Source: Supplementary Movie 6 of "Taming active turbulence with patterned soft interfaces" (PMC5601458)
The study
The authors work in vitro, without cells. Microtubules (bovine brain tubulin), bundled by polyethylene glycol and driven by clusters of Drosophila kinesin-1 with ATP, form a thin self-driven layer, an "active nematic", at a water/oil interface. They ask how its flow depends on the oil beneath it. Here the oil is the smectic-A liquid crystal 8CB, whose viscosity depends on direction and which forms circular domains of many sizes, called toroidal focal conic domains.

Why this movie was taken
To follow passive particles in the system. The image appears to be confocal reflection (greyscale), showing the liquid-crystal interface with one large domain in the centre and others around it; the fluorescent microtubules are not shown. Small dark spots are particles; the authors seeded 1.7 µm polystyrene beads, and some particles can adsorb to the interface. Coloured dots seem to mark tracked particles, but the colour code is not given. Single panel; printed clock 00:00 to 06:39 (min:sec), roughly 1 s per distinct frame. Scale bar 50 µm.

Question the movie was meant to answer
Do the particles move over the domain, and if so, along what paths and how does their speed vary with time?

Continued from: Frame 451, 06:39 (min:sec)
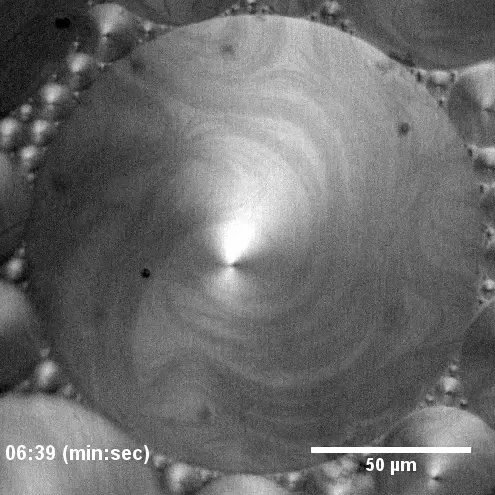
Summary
Kinesin-1 clusters spend ATP sliding antiparallel microtubules apart, so the bundles extend, buckle and push fluid. Over this domain the layer forms a vortex around an off-centre smectic defect, turning clockwise throughout. The 8CB layers, known to be concentric in such domains, should resist flow least around the centre, and they probably guide it. Near the core the layer turns almost as one piece; farther out it shears, down to about 2°/s.

The vortex pulses. The faint bands, probably bundles, fold, wind back as spiral arms into rings, then fold again. Alignment is lowest near 00:08, 01:15, 02:28, 03:30, 05:03 and 06:12, and highest near 00:50, 02:00, 03:00, 04:20 and 05:27. The inner bands turn at about 10–12°/s at the end of most aligned phases and only about 5–6°/s when folded. Extension probably powers circulation until the aligned bundles bend and redirect stress across the rings, starting in the outer layer. Particles therefore spiral in and out, cross the rim, and briefly run backward near the edge (05:50–06:12).

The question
The particles do move. They mostly circle the defect clockwise, on paths from a 12 µm orbit, kept from 00:00 to at least 06:33, to inward and outward spirals (03:42, 05:38) and runs across the rings (06:08–06:34). Speed is not steady: typically 1–4 µm/s, near zero for some at the rim, and it rises and falls with the band cycle. The 12 µm particle varies between roughly 5 and 12°/s; the tracked core particle slows around 05:00, peaks near 10°/s at 05:55 and slows again by 06:05. Radius alone cannot explain this, though one outer particle slows at 02:55, before the bands fold.

The movie answers paths clearly and shows a roughly repeating rise and fall of speed. Tracks are short, particles differ in depth, and five intervals cannot establish a strict period. The link to buckling is inferred, since the bundles are unlabelled here; in the study's paired movie, similar bands follow the fluorescent bundles.

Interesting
First, folding recurs about every 70 s (intervals of roughly 60–95 s), and inner rotation rises and falls together with alignment (correlation about 0.75). The layer may act as a relaxation oscillator, with extension building stress that bending releases. Confidence in the recurrence is fairly high: a fluorescent eddy in another movie of this study alternates between rings and folds about every 135 s. Mechanism is less certain. Imaging labelled microtubules over one domain while ATP or kinesin is varied should show whether the interval shortens as activity rises.

Second, one particle keeps its 12 µm orbit through at least five foldings, while another lingers near 5 µm, shares a similar angular speed and then escapes (04:15–04:34). A nearly rigid core could reflect orbiting +1/2 defects, known in other confined active nematics, around a quiet centre; but the persistent particle looks defocused, so it may ride at another depth, partly sheltered from radial flow. Confidence is moderate, with few particles. Dense beads imaged at several depths, with defect tracking across domain sizes, would test it.

Third, the vortex never reverses, yet its edge sometimes does, and particles over neighbouring domains move against it (05:20). Neighbouring vortices may couple, or handedness may simply persist by chance. Confidence is low from one domain. Mapping rotation across many domains, touching and isolated, would separate coupling from chance or a built-in bias.

